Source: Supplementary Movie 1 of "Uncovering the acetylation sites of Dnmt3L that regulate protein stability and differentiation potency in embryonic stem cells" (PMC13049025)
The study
The authors work on Dnmt3L, a catalytically inactive cofactor of the de novo DNA methyltransferases, in mouse embryonic stem (ES) cells. They make stable ES lines carrying an empty vector or extra Dnmt3L, either normal or with one lysine changed to arginine so that it cannot be acetylated at that site, and compare the lines, including how they differentiate.

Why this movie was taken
It is part of the in vitro cardiac differentiation assay, in which embryoid bodies (cell aggregates made from ES cells) are watched for contraction. Phase-contrast clips, no fluorescent marker. Four columns, left to right: ET (empty vector control), Dnmt3L_WT (normal Dnmt3L), Dnmt3L_K238R and Dnmt3L_K412R (the two lysine mutants). Each column has two panels; the lower one looks like a closer view of the upper, but this is not stated. The printed clock runs from 00:00 to 00:10, apparently seconds. The day of differentiation, magnification and scale are not given.

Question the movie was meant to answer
What do the cell masses of each line look like during cardiac differentiation, do they move, and do the four lines differ?

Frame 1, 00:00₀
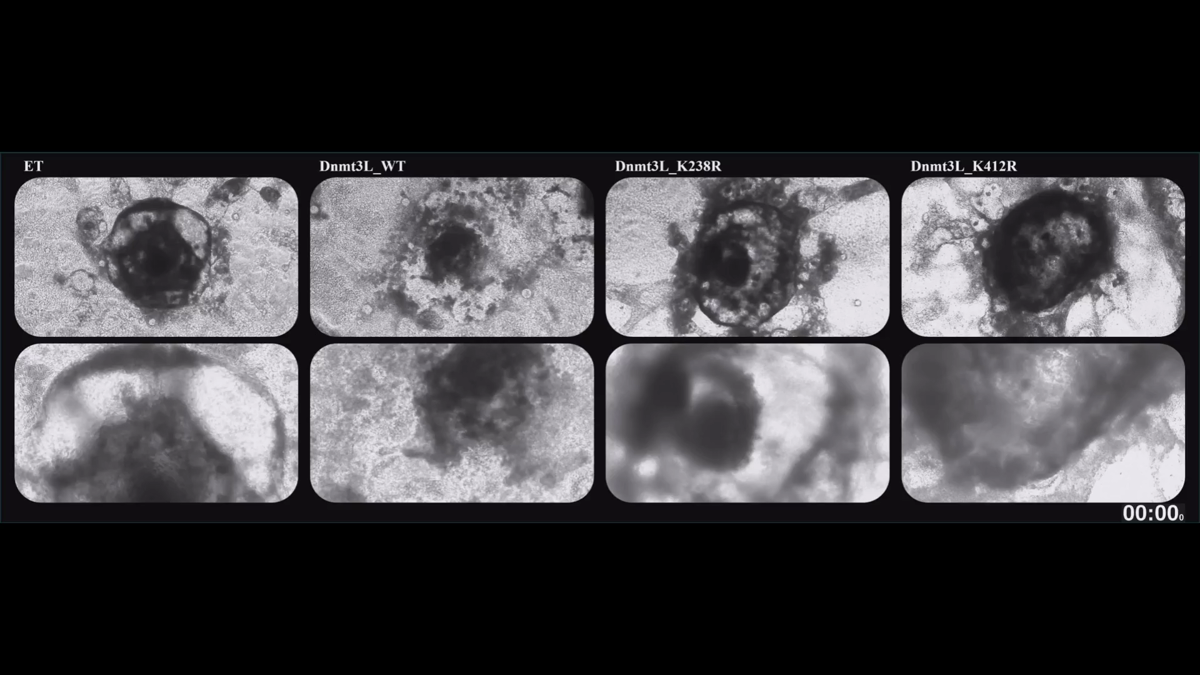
Embryoid bodies are aggregates in which ES cells leave pluripotency and form derivatives of all three germ layers. In such cultures, some mesodermal cells become cardiomyocytes; they assemble sarcomeres, couple through gap junctions, and immature pacemaker-like cells among them fire spontaneously, so calcium waves make whole patches contract in rhythm. Dnmt3L has no catalytic activity but binds Dnmt3a and Dnmt3b and stimulates de novo methylation, which helps settle which genes stay silent as cells choose fates. Lysine-to-arginine keeps the positive charge but cannot be acetylated, so the mutants ask whether acetylation at K238 or K412 tunes that role, with beating as the readout.

All four bodies appear attached, with cells spread around them, but their architecture differs. The control has a dense core joined to a thin outer wall across clear spaces, probably fluid-filled cavities of a cystic body, whose wall is often endoderm in other cultures. K238R is also walled, with an off-centre dense mass beside a clear space. K412R has a thick, dense rim around a thinner centre. The WT body lacks a wall: a compact clump grades into loose, scattered cells, suggesting flattening or poorer cohesion. Darkness here mostly reflects tissue thickness, not cardiac identity. One body per line cannot establish a genotype effect, and a still frame cannot show contraction.

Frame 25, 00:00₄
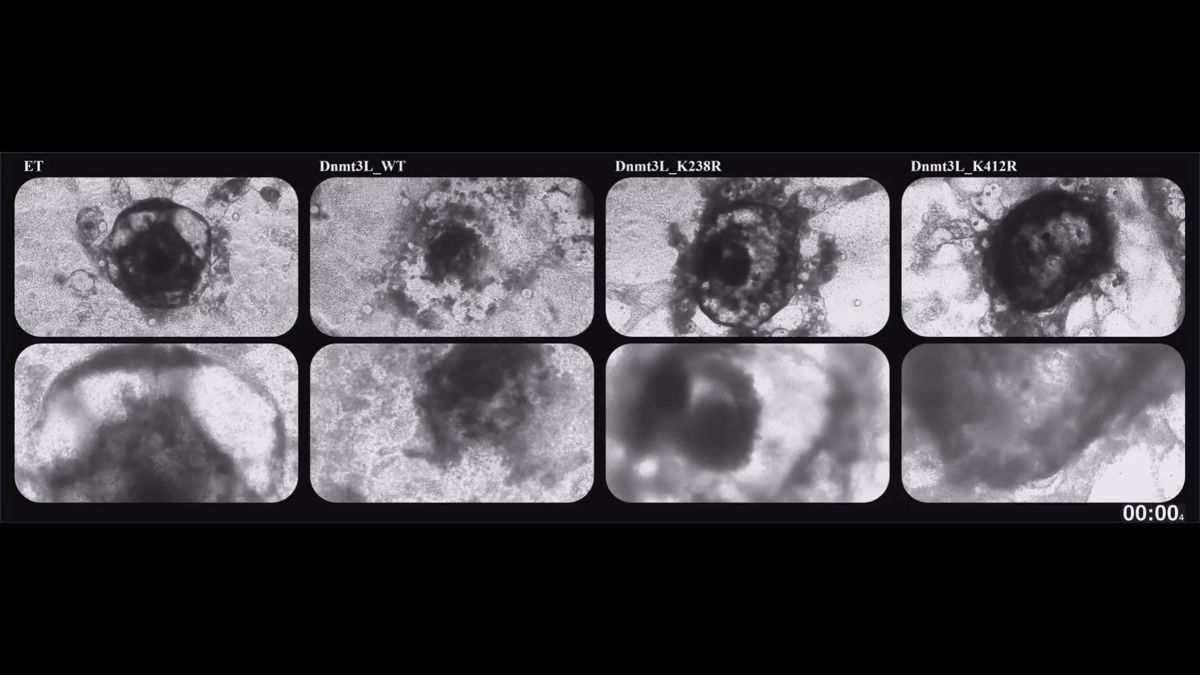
The K412R body is contracting as the clip opens, reading the clock's small digit as tenths of a second. Its dense rim is already drawn slightly inward, pulls in a little further until about 0.2 s while the tissue just inside it shifts toward the body's centre, and eases back by about 0.4 s. The cells outside the rim stay put, so the dish and the focus are not moving. A pull and release this brief fits a cardiomyocyte twitch: calcium entering through L-type channels triggers release from the sarcoplasmic reticulum, sarcomeres shorten, and the calcium is then pumped away. The shift is very small, so a repeat is needed to call it a beat.

The control core's notched margin creeps outward, toward its wall, over the same time, as relaxing or refilling tissue would. The WT clump and the K238R inner mass show no clear displacement. In other mouse embryoid body cultures beats can be seconds apart, so a still half-second says little about them.

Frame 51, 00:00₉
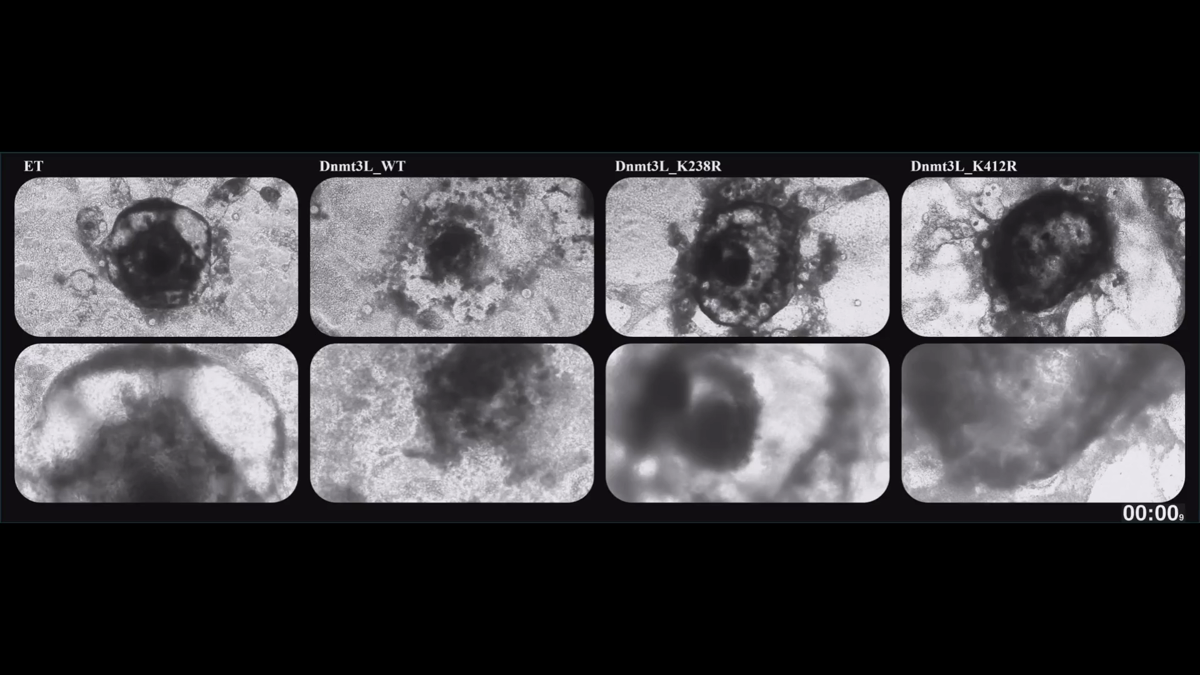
The control and WT bodies both contract before 0.9 s is out. In the control, the core's flank beside the larger clear space draws in at about 0.6 s and carries the deep mottled tissue with it. At about 0.9 s that flank springs back, while the notched margin on the other face of the core sinks away from the wall. One group of coupled cardiomyocytes is probably shortening slightly before another, so the core twists instead of simply shrinking. The strands follow only a little and the thick wall beyond them hardly moves, so most of the force is taken up inside the body.

In WT, the edge of the clump and the loose cells beside it jump sideways at about 0.55 s and mostly return within 0.2 to 0.3 s. The clump's edge moves outward, toward the loose cells, so the force may come from cardiomyocytes spread in the sheet and not from the clump itself.

The K412R rim is now at rest, and the K238R inner mass has not moved.

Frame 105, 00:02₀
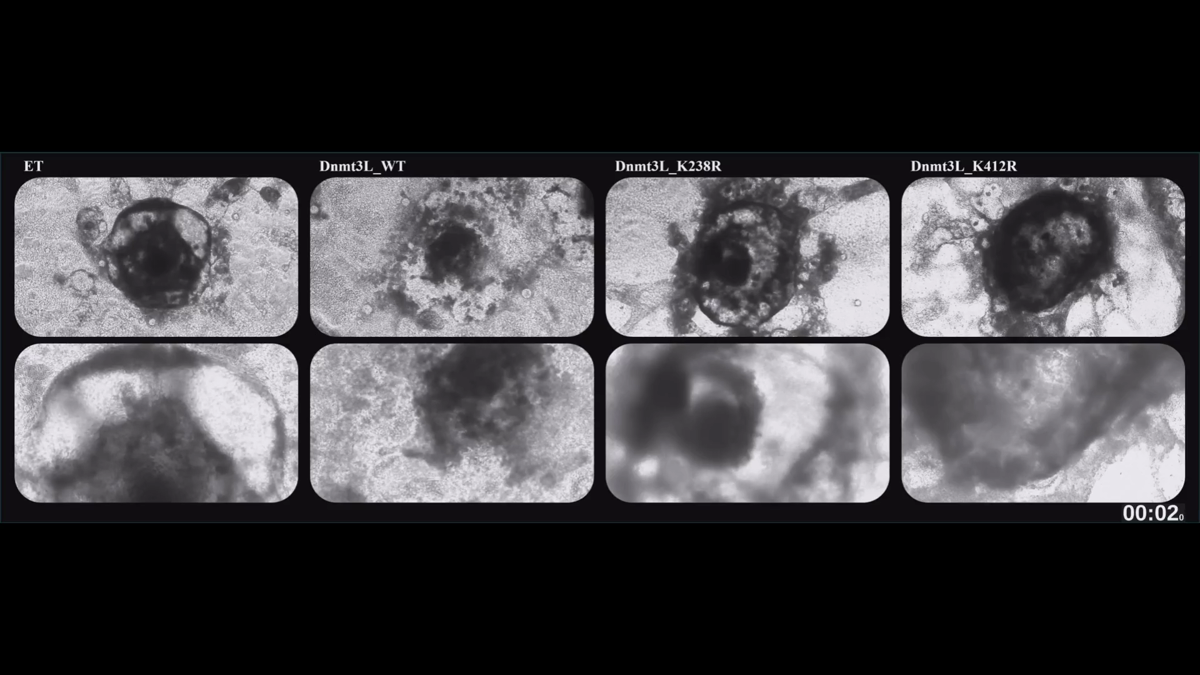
The K238R inner mass contracts at the end of this interval, after almost two seconds at rest. Its free edge begins to draw in midway along at about 1.8 s; by 1.9 s the lower margin has shifted toward the clear crescent and the upper free edge has slid the same way, and the mass holds that pose at 2.0 s. The displacement is a few percent of the mass's width. A nearby patch of the outer wall and the small dark body in the clear space follow by a fraction of that, so the tissue is deforming and the dish is not being jolted. An onset over one or two tenths of a second suits sarcomere shortening.

The other bodies keep their own time. The control core eases outward until about 1.6 s, draws its flank in at 1.7 s and snaps back at 1.9 s, one second after its last cycle. The WT clump edge and sheet jump at about 1.3 and 2.0 s, roughly 0.75 s apart. A shared vibration or a focus change could not give each body a different rhythm. The K412R rim shows no new pull.

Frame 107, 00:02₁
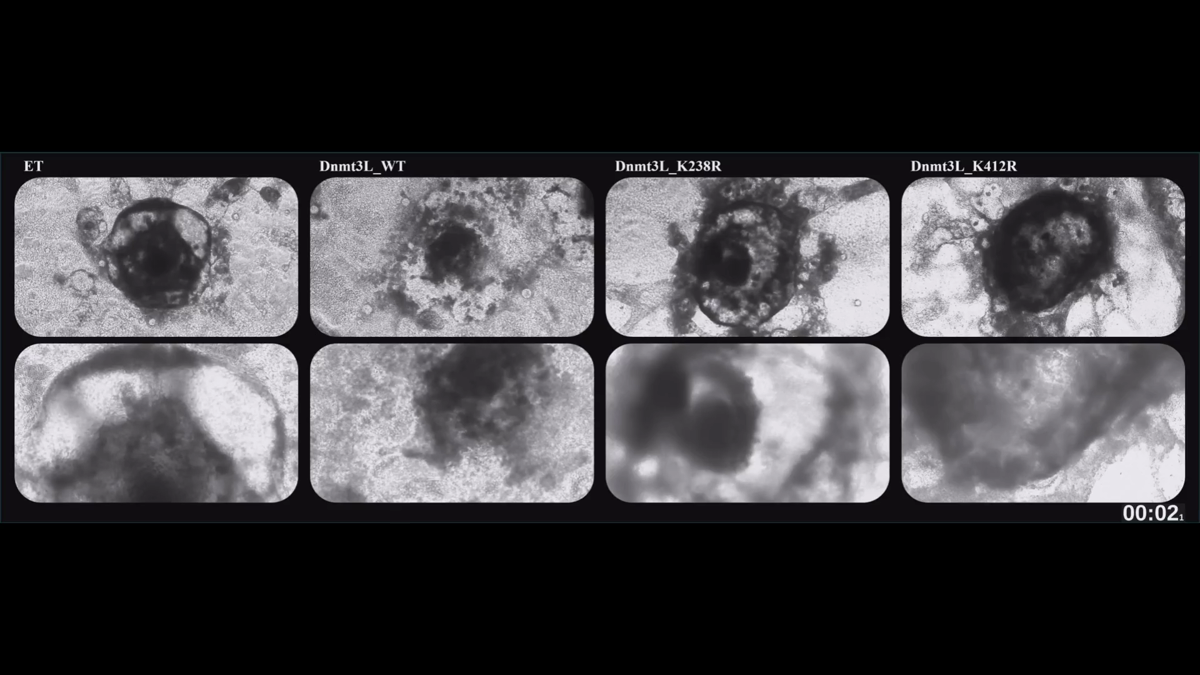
The K238R inner mass reverses its pull within this 0.1 s. Its lower margin, which had been drawn toward the crescent, swings past its resting place to the far side; the crescent narrows and dims, and the upper part of the ragged free edge draws back. The outer wall shifts slightly with it.

The overshoot is informative. Soft tissue in fluid is heavily damped, so simple release should creep back to rest and stop there. Going well beyond rest this quickly suggests that a second group of cardiomyocytes, excited a little later or lying on the opposite side, is now shortening while the first lets go. Slow conduction through immature, sparsely coupled gap junctions could produce such a delay, though this movie does not report electrical activity. A purely elastic rebound from stretched neighbours remains possible.

The control core is still near the inward end of its cycle at the notched margin, and the WT clump edge is part-way through its second jump of about the last second. The K412R rim is at rest.

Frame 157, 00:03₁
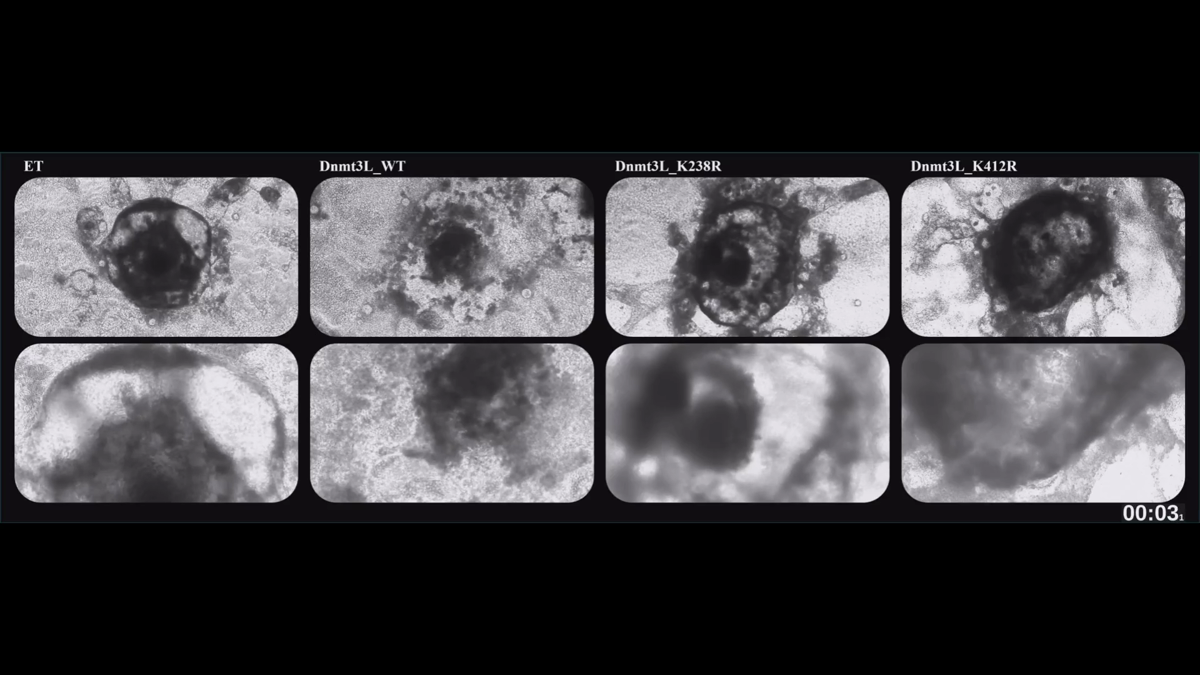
The K238R inner mass relaxes and then rests. Its lower margin and free edge return from the overshoot by about 2.3 s and settle by 2.5 s, after which nothing moves. The whole contraction therefore took about 0.7 s, longer than one simple twitch might need, in keeping with two groups of cells firing in turn.

The K412R body repeats its opening contraction. From about 2.3 s the outer rim pulls inward and the tissue just inside it shifts toward the centre, and both recover most of the way by 2.6 s. The same places move in the same direction as at 0.2 s, while the cells outside remain still, so this is now likely to be beating, with about 2.3 s between beats.

The control core completes another cycle, its flank drawn in at 2.6 s and released by 2.8 to 2.9 s as the notched margin sinks. The WT clump edge and sheet jump again at about 2.8 s. All four bodies have now shown recoil, the feature that separates a beat from a lasting shift in focus.

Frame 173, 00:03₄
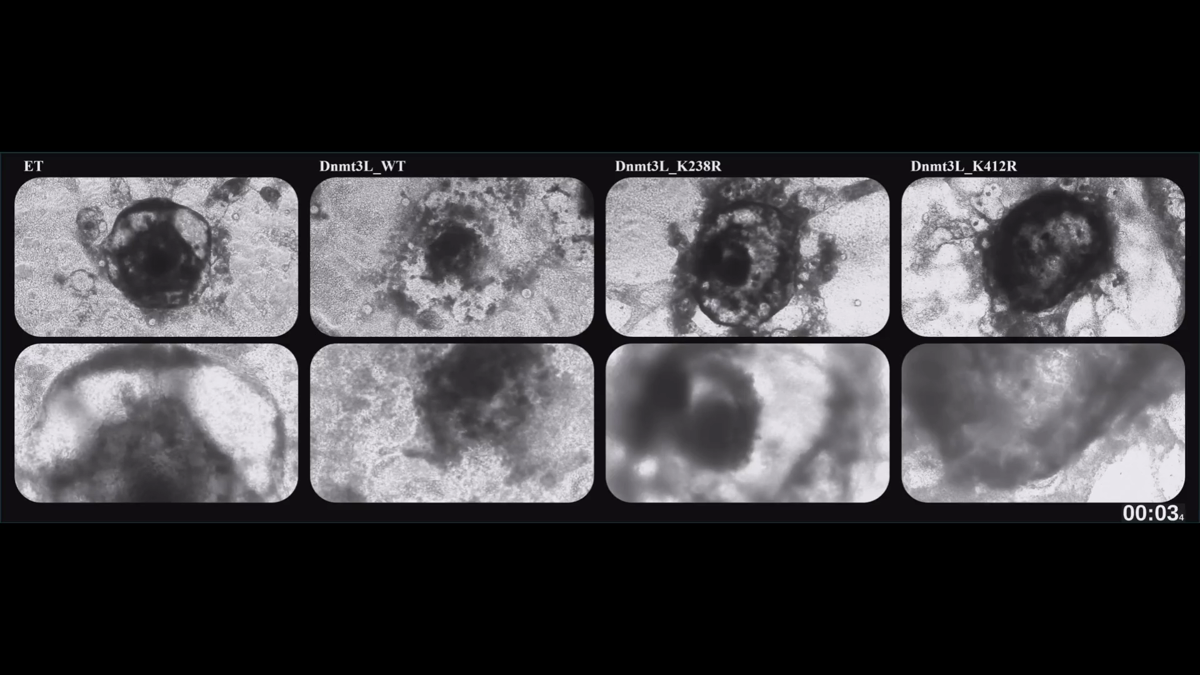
The control core is between beats and relaxing. Its notched margin, which sank away from the wall at about 2.9 s, creeps back outward through this interval, and the flank beside the larger clear space stays at rest. The slow return contrasts with the abrupt inward step: cardiomyocytes shorten quickly once calcium rises, but lengthen only as calcium is cleared and as strands, neighbours and fluid pressure stretch the tissue again. During this pause the pacemaker-like cells are probably depolarizing toward their next threshold.

The WT clump and its sheet are also at rest after the jump at 2.8 s. The K238R inner mass and the K412R rim hold still, each less than 1.5 s after a contraction; both paused longer than that earlier, so their stillness is an ordinary gap between slow beats and not a loss of function.

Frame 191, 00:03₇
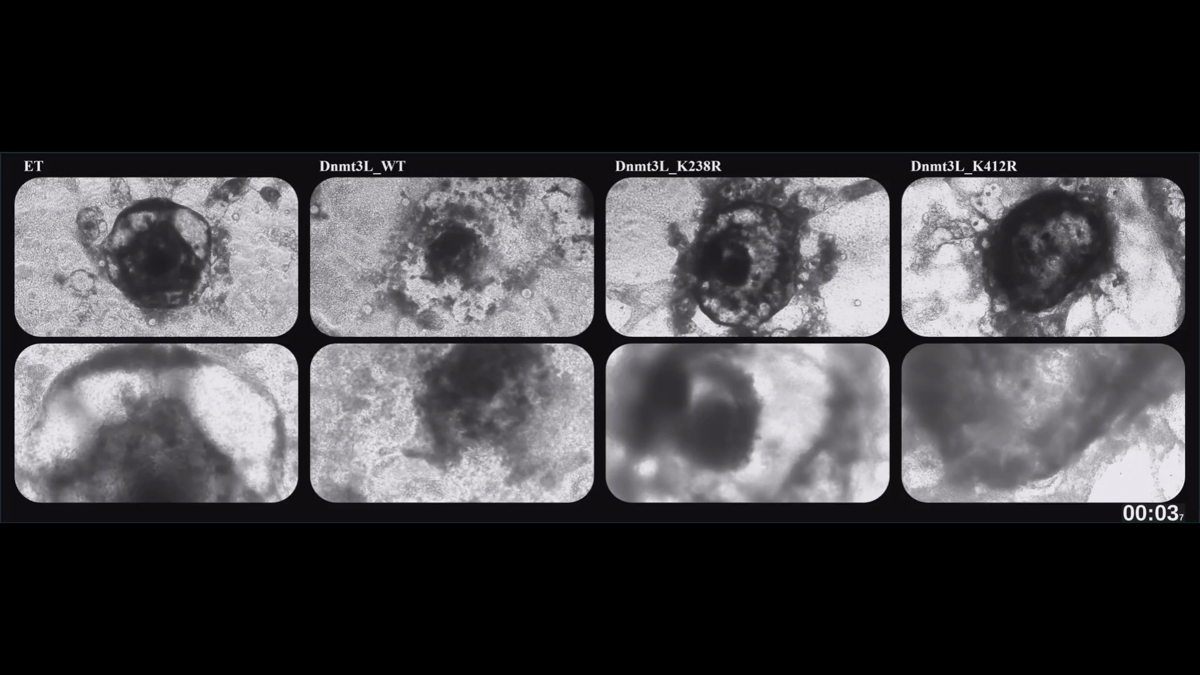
The control core starts its next beat. The flank beside the larger clear space draws in at about 3.6 s and stays drawn in to 3.7 s, while the notched margin is at the outermost point of its slow return. One face of the core is thus pulling in before the other has begun, the same order as in the previous three cycles. A fixed sequence suggests that excitation starts in, or reaches, the flank first, although the flank could also be moved passively by shortening deeper in the core.

The WT clump edge and sheet jump at just under 3.6 s and return before 3.8 s, again about 0.75 s after the last jump. Successive beats so evenly spaced point to one dominant pacemaker region driving well-coupled cells.

The K238R inner mass and K412R rim remain at rest.

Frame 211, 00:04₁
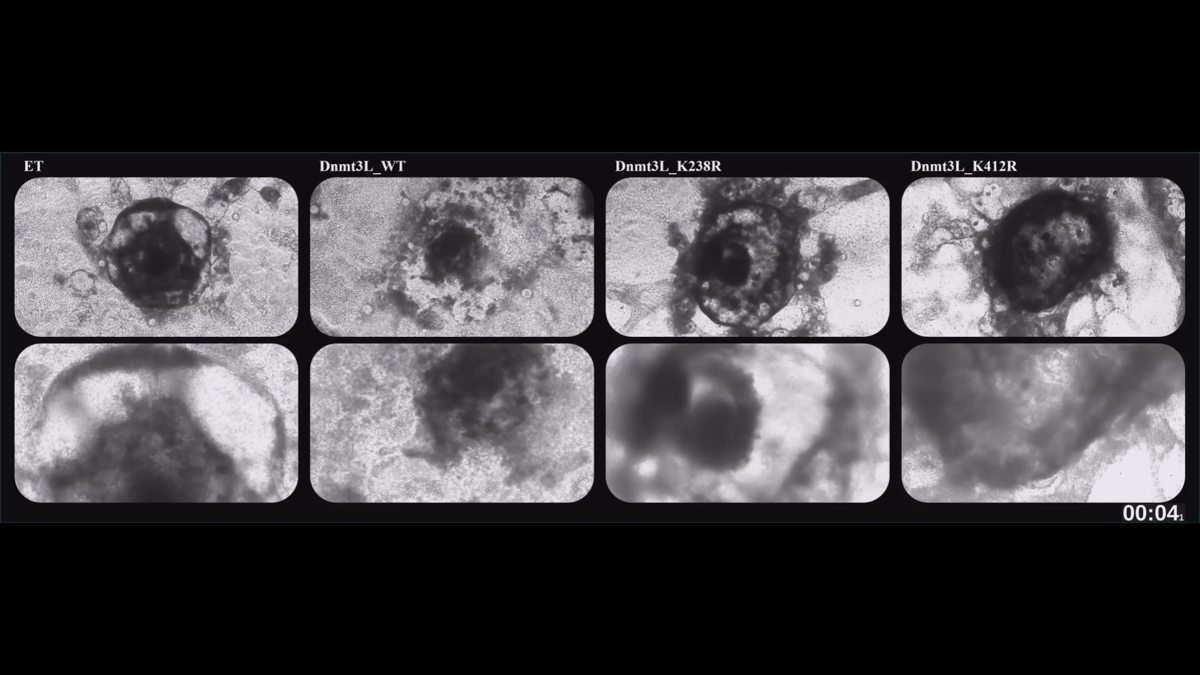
The control core finishes its beat. The flank releases at just under 4.0 s and the notched margin sinks at the same moment, then starts to ease back before 4.1 s. Four cycles now lie about one second apart, close to 60 beats per minute if the clock is real time. Purified mouse ES-derived cardiomyocytes in another study averaged 43 beats per minute (PMC4575154), so this is an ordinary rate for spontaneous firing without nerves or hormones. The strand that looks denser at about this time is being tugged slightly by the core, while the wall beyond it hardly shifts.

The K238R inner mass begins to stir at the very end: the middle of its free edge draws in slightly at 4.1 s, where its last contraction also began. The WT clump and sheet rest between jumps, and the K412R rim is still.

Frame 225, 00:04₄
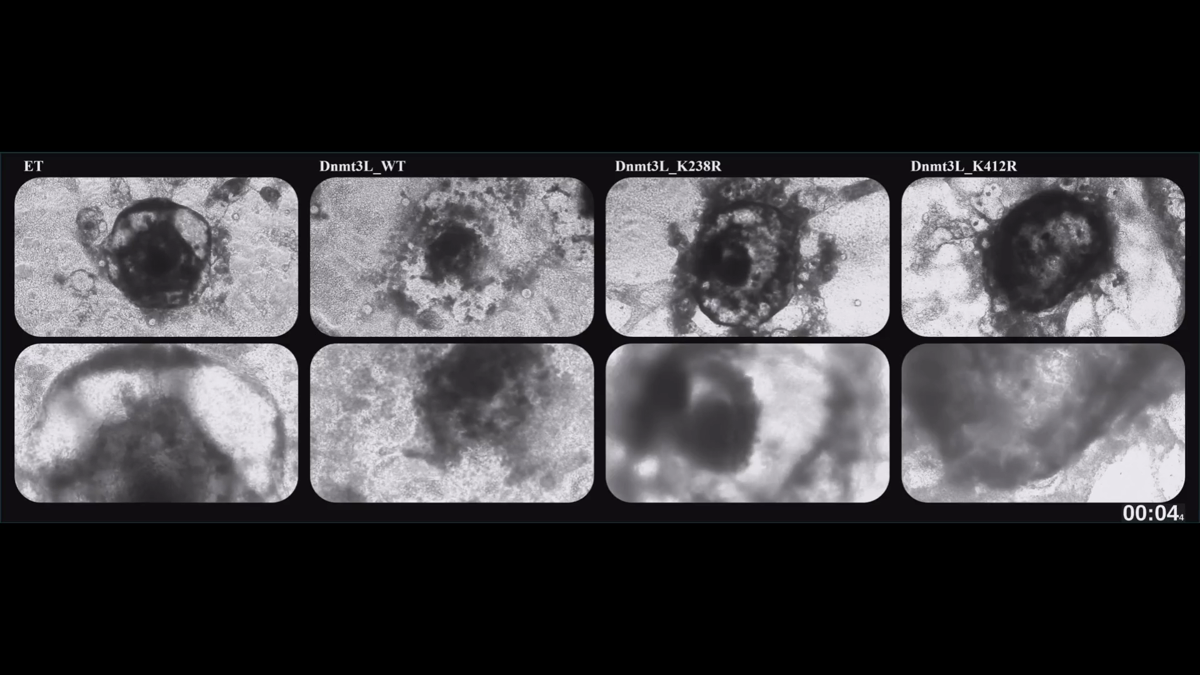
The K238R inner mass beats a second time. At about 4.2 s its free edge draws in and its lower margin shifts toward the crescent; by 4.4 s the mass has swung back through rest to the opposite side, narrowing the crescent. The route, the order and the size match the contraction at 1.8 to 2.1 s, so the same groups of cardiomyocytes are probably being recruited in the same sequence. The two beats lie about 2.3 s apart, a slow rhythm with a long, flat rest between. In cardiomyocytes generally, such a rest can mean a slow diastolic depolarization, for example with little funny current or a strong resting potassium current.

The WT clump edge and sheet jump at 4.4 s. The control core is in its outward, relaxing phase, and the K412R rim is still.

